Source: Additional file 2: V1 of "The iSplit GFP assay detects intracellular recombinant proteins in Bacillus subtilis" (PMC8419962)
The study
The authors set up a two-part GFP system in the bacterium B. subtilis. A target enzyme carries a small GFP fragment and a second plasmid encodes the rest of GFP (the detector). They test it in bulk cultures and in single cells.

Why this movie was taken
It is a control for the single-cell imaging. Strain DB430 carries both plasmids as empty vectors (pBSMul1 + pHT01), so no target, detector or sfGFP gene is present. Cells grow in a monolayer chamber 0.7 µm high, at 30 °C, under constant flow of enriched LB medium with 1 mM IPTG (the inducer) and 1 µM propidium iodide (enters dead cells and binds DNA). One panel, three merged channels: phase contrast (gray), GFP filter (green), propidium iodide through an mCherry filter (red). One frame every 10 min; printed clock 00:00 to 17:40 (hh:mm). Scale bar 10 µm. The paper does not explain the yellow box.

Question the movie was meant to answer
How do these control cells grow and look over time, and what signal, if any, appears in the green and red channels?

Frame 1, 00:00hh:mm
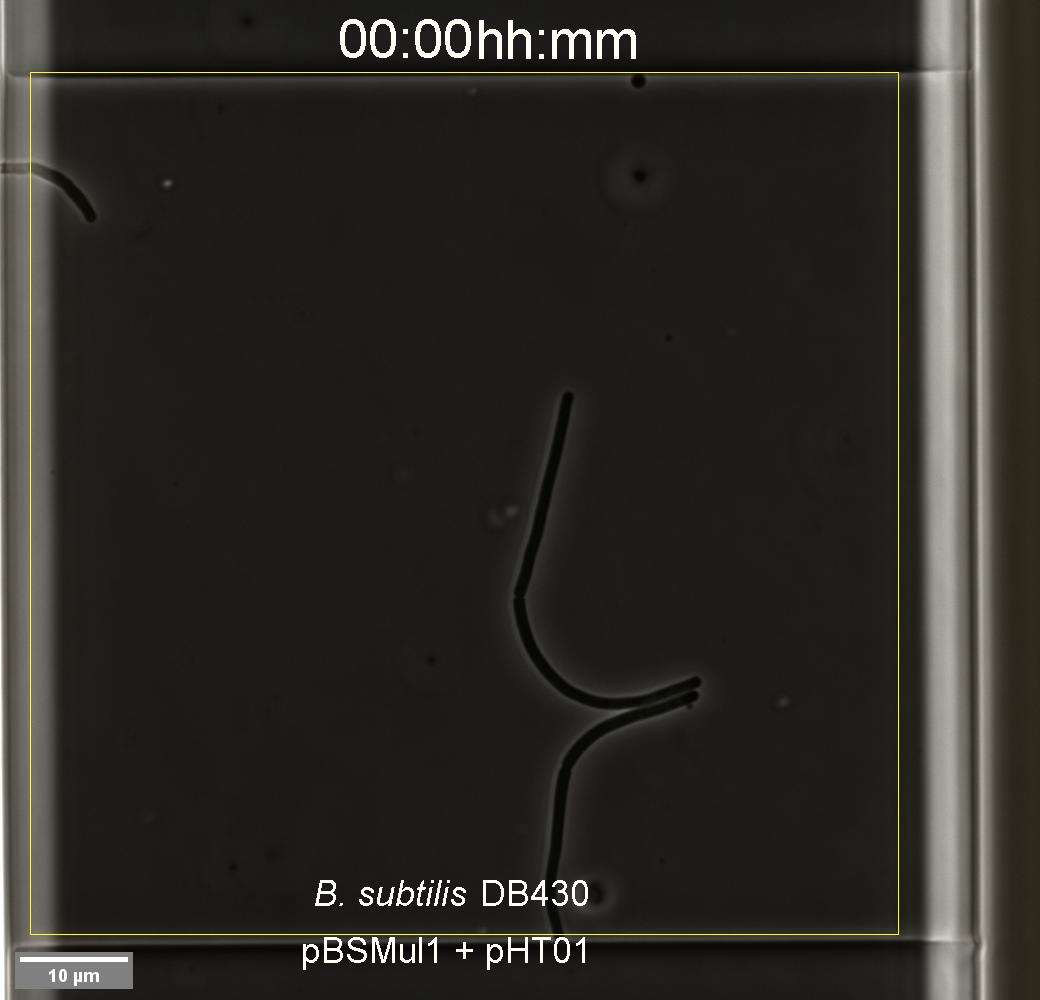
The system is a founder population of *Bacillus subtilis* DB430, a rod-shaped bacterium that elongates by inserting new wall along its sides and divides by building septa across the rod. Daughters separate only when autolysins cut the shared septal wall; in other work, growing cells with low autolysin expression stay linked as chains. The 0.7 µm ceiling keeps growth in one layer, while flowing enriched LB supplies nutrients. Both plasmids are empty, so IPTG has no GFP gene to induce: any signal through the GFP filter should be autofluorescence or background. Propidium iodide is kept out by an intact membrane and lights up on DNA once that barrier fails. The control therefore probes growth, survival and background signal together.

At the start the chamber is nearly empty. Two long filaments lie with their ends side by side, and a third enters from the chamber edge. Stretches of roughly 15–20 µm, far longer than a typical single rod, with kinks that probably mark septa, suggest chains of unseparated cells, although phase contrast cannot resolve most septa here. The cells are uniformly phase-dark, as expected for dense, intact cytoplasm, and show no visible GFP-channel or propidium iodide signal, so they look alive; growth cannot be judged yet.

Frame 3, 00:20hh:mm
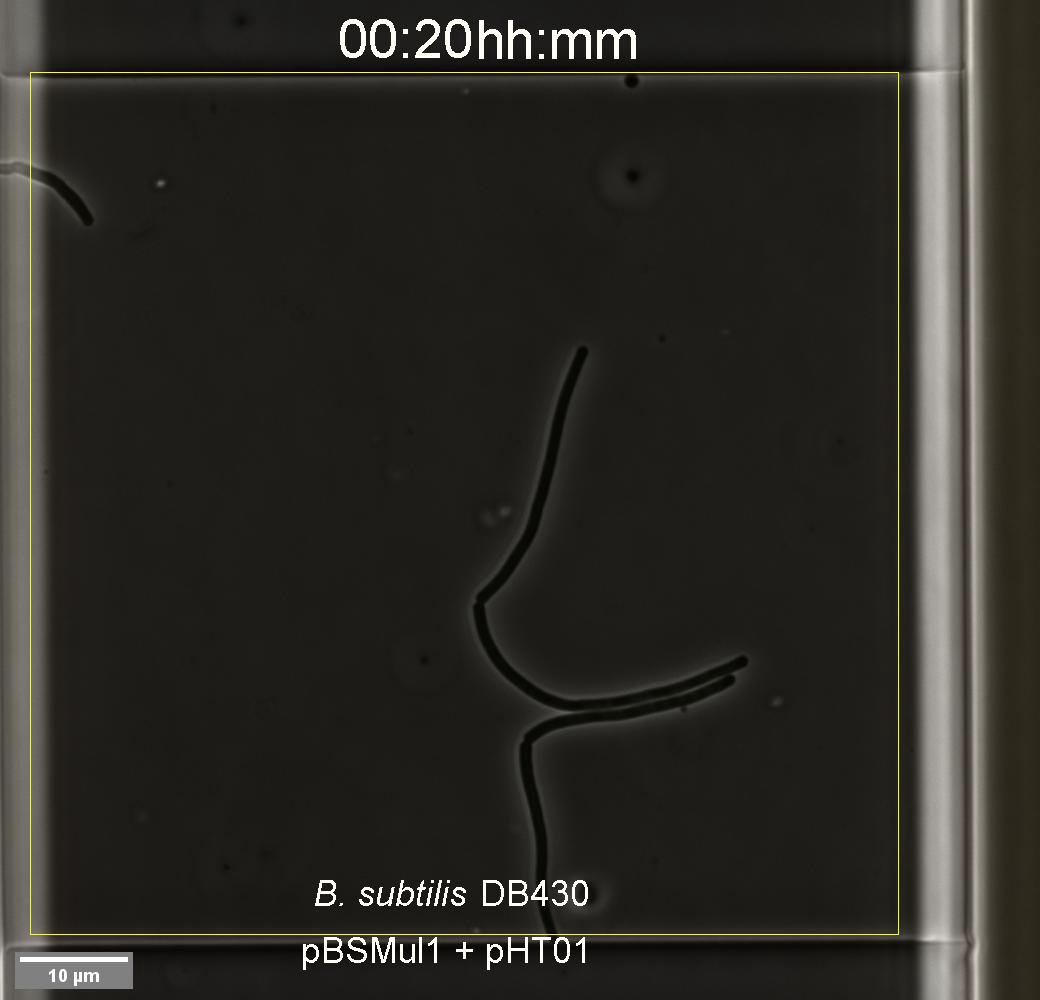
The filaments are growing fast along their whole length while their cells stay joined. The upper filament lengthens from roughly 41 to 55 µm in 20 minutes, which corresponds to a doubling time of about 45–50 minutes. Both arms flanking its kink lengthen by about a third, so growth is spread through the filament rather than confined to its tips, consistent with wall insertion along the sides of many linked cells.

As the filaments elongate, their free ends slide forward side by side and their middles bow outward, sharpening the kinks. Friction with the chamber surfaces and medium probably resists the sliding enough to make the filaments buckle. Bending focuses at the kinks, where a faint notch supports the idea of septa acting as hinges, but nothing separates there. The edge filament becomes wavier while its tip barely advances.

Neither propidium iodide nor GFP-channel signal appears, so growing cells with IPTG and no GFP gene show no visible autofluorescence at this display setting.

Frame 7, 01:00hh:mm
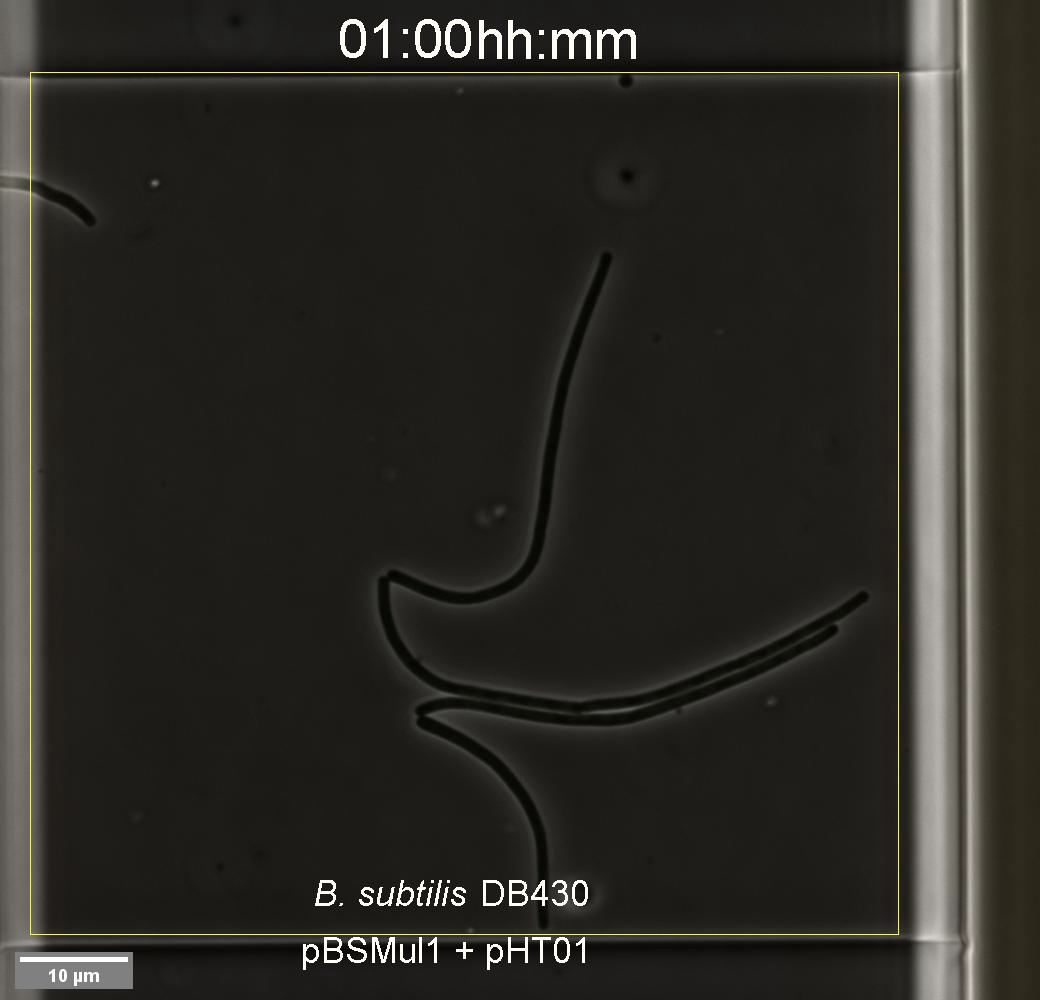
The chains keep growing exponentially, without a slowdown. The upper filament lengthens from about 55 to 96 µm in 40 minutes, a doubling time near 50 minutes that matches the earlier estimate. Both arms flanking its kink grow roughly 1.7-fold, so cells all along the chain are still elongating.

Because extension adds up along a chain, each arm pushes both its free end and its kink. The free ends advance about 9–12 µm while the kinks are driven the opposite way and fold into sharp angles, and the upper arm buckles into a hook. Drag probably resists sliding enough to store growth in these bends. The sharp corners, now like two blunt poles meeting, strengthen the septal-hinge idea; separation may be starting there, but the arms still move as connected pairs.

The edge filament gains little inside the chamber and straightens somewhat; growth outside the view cannot be judged. With no visible GFP-channel or propidium iodide signal, the cells appear intact and without detectable autofluorescence.

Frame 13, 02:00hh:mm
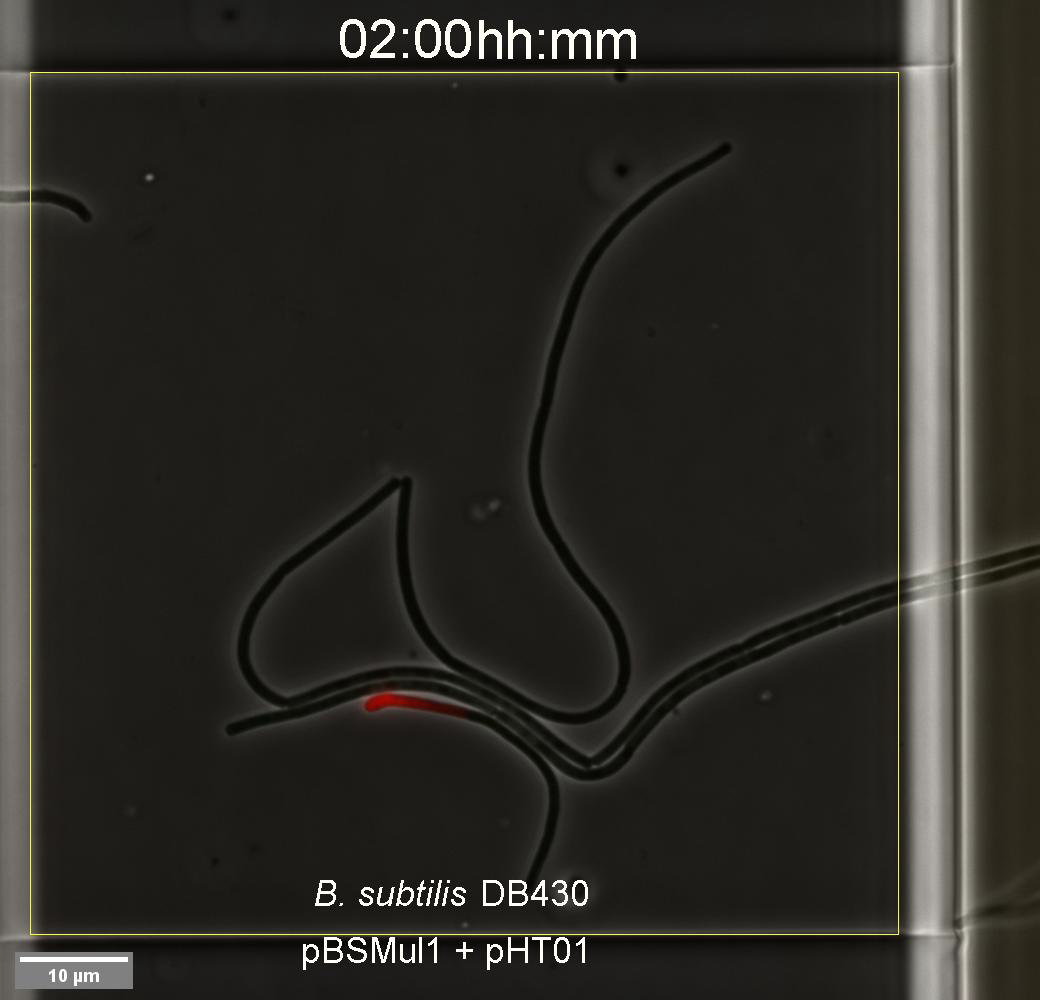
The lower chain breaks into two at its folded kink between 01:10 and 01:20, confirming that site as a separable junction; autolysins probably cut its septal wall, perhaps helped by bending stress. The freed branch then grows in both directions, sliding one new end about 13 µm past its former partner while its other end leaves the chamber beside the upper chain. The upper chain's free arm roughly doubles (about 44 to 94 µm), so growth stays near a 50–55 minute doubling time, and its folded kink still appears joined.

The severed lower branch fares differently. Propidium iodide appears faintly at its new end at 01:50 and strongly by 02:00, so membrane integrity has failed there. The stain fades over roughly 10 µm, suggesting dye spreading through connected cytoplasm or neighbouring cells failing in turn. Damage during separation is one possible cause, but the half-hour delay leaves this open. Even the dying cells show no GFP-channel signal.

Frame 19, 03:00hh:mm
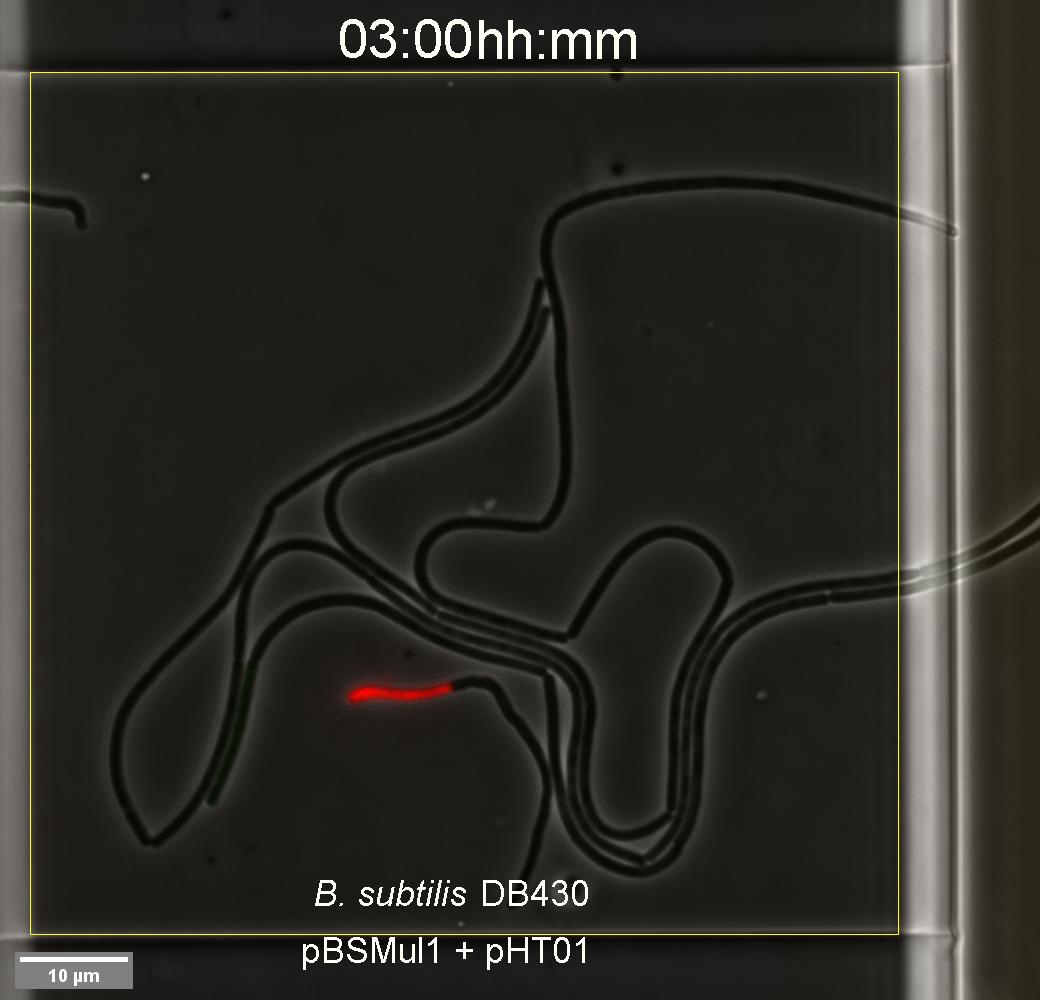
The upper chain now separates too: between 02:00 and 02:10 its fold opens into two blunt ends. This second break at a sharp corner strengthens the septal-hinge idea. Both daughters keep elongating, so their new ends slide forward together about 20 µm or more. The freed arm lengthens from about 94 to roughly 215 µm, a doubling time still near 50 minutes. With its leading end reaching the chamber margin, it folds into a deep U, and new angular kinks probably mark further septa.

The dying end brightens with propidium iodide until it is nearly uniform, but stays about 10 µm long with a sharp inner limit. That argues against continued spread through open cytoplasm; a completed septum probably protects the unstained neighbour, which buckles behind the non-growing end. The caption hides the rest of this branch, so its growth is uncertain.

From 02:50 a very faint GFP-channel signal marks the free end of the branch that broke away from the lower chain. It covers about 13–14 µm and stops sharply, so a single cell or sealed compartment probably differs from its neighbours. Without a GFP gene this is autofluorescence or background.

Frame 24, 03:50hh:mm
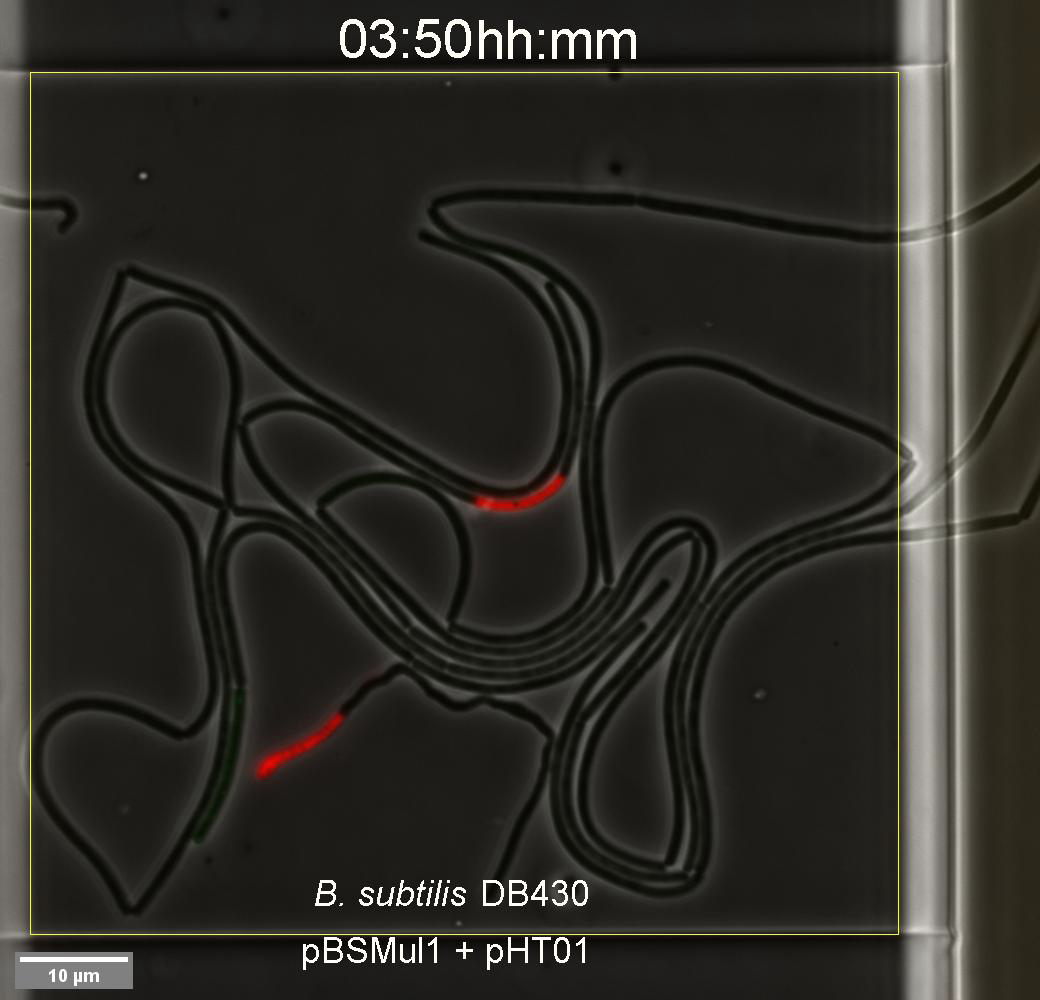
A second cell in the lineage dies while its chain keeps growing. A stretch about 8–9 µm long, unstained at 03:10, takes up propidium iodide by 03:20. It then brightens with sharp limits at both ends, lengthening little while unstained chain continues on either side. Death inside a chain, with no break visible there beforehand, makes separation damage an unlikely general cause; completed septa probably confine the failure. The first dead end is displaced about 10 µm, probably pushed by its growing, zigzagging neighbour.

Living cells add length into loops and parallel bundles, driving one sharp corner more than 20 µm. At least one other fold appears to open, leaving blunt ends sliding within the bundle, while other corners stay joined.

The terminal segment with GFP-channel signal keeps its sharp boundary but gains only about 1–2 µm in 50 minutes, when its relatives should double. A slowed or stressed, autofluorescent cell is plausible; GFP is not.

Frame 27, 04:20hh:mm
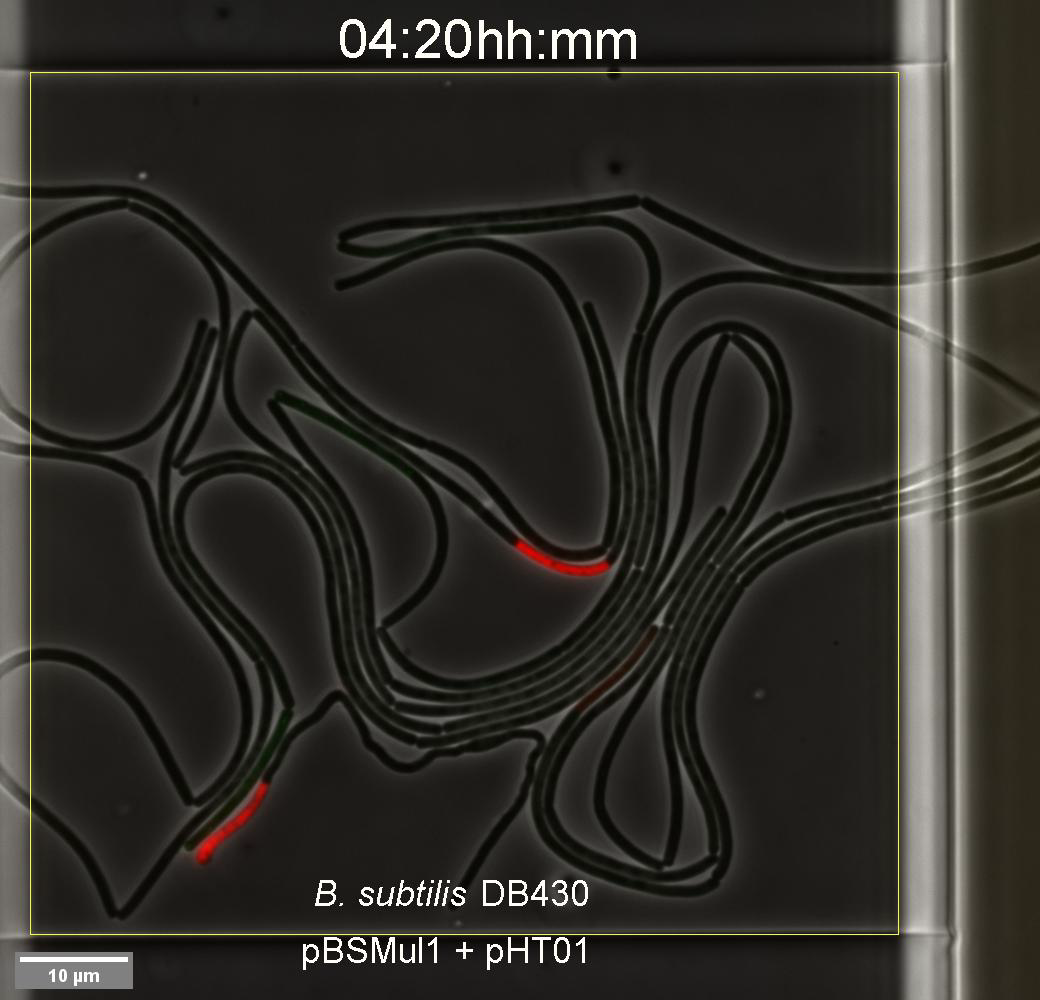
A third cell is failing while the colony around it keeps elongating. Propidium iodide is just detectable by 04:00 in a segment about 10 µm long within the bundle. By 04:20 it is clearer but still dim, so dye entry is slower than in the second death, perhaps because the membrane leaks only partially. The two earlier dead cells stay near 9–10 µm, while the zigzag chain behind the first lengthens from roughly 24 to 33 µm, so its living cells grow and push their dead end about 10 µm.

A corner on the left-hand loop opens by 04:00, and its blunt ends then slide apart. Growing chains drive other loops out of view.

A second sharply bounded segment, faint at 03:50, strengthens in the GFP channel and seems to extend from about 12 to 15 µm. That weakens the idea that this signal marks stalled cells; cell-to-cell variation in autofluorescence is likelier.

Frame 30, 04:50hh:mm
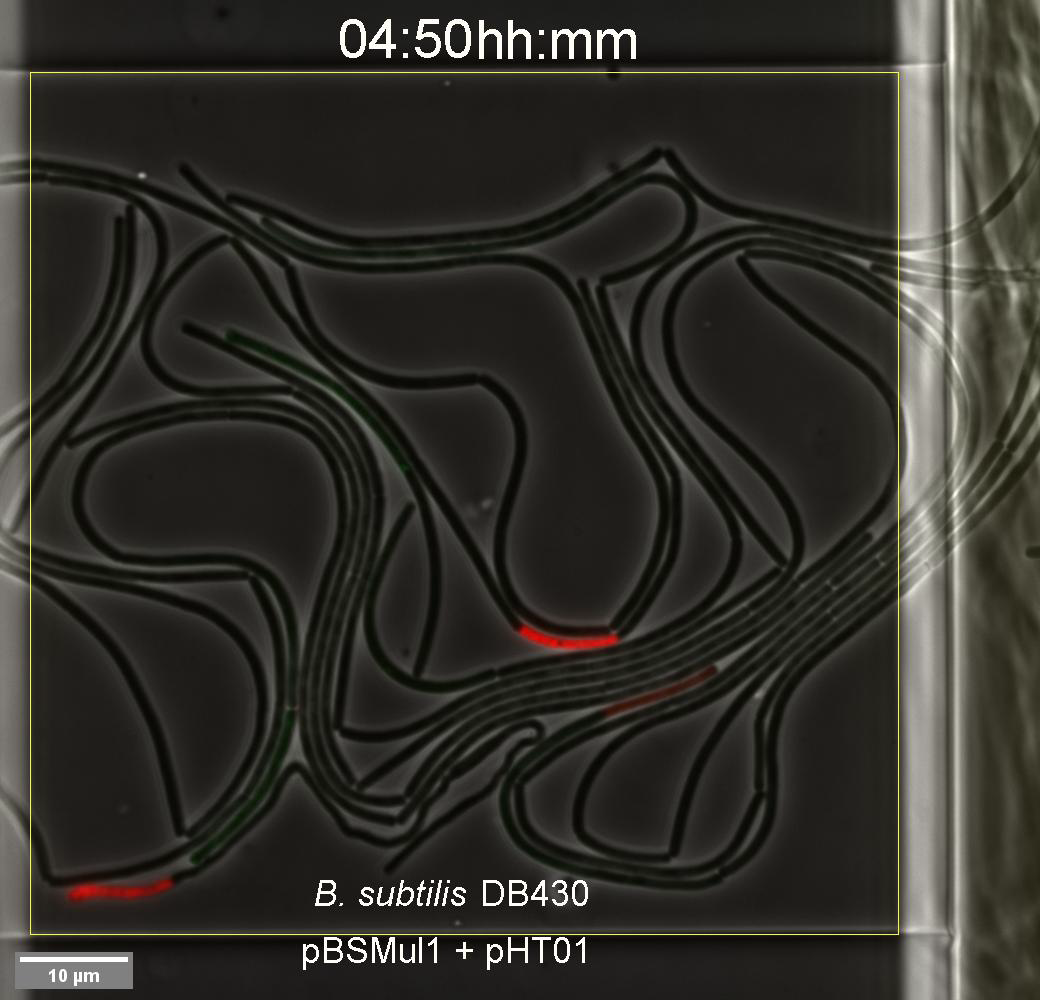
The living chains keep growing and coming apart, so the colony now spills out of the chamber. Three more folded junctions open: one in the central loop by 04:30, whose blunt ends overlap by about 15 µm at 04:50, one at the top of the colony, and one at the end of the upper GFP-channel segment. Separation probably follows cutting of the septal wall, after which elongation slides the daughters past each other. Bundles cross into the supply channel, where out-of-focus filaments appear, possibly partly from elsewhere.

No new death is visible. The third failing segment stays near 11 µm and stains only slightly more, so growth has stopped despite slow dye entry. Its two dead predecessors also stay at 9–10 µm while living neighbours displace them.

The upper GFP-channel segment lengthens from about 15 to 21 µm, a doubling time near an hour and so close to the founders' 50 minutes; the lower gains only 1–2 µm. Faint autofluorescence therefore does not track growth rate, and without a GFP gene cannot be reporter expression.

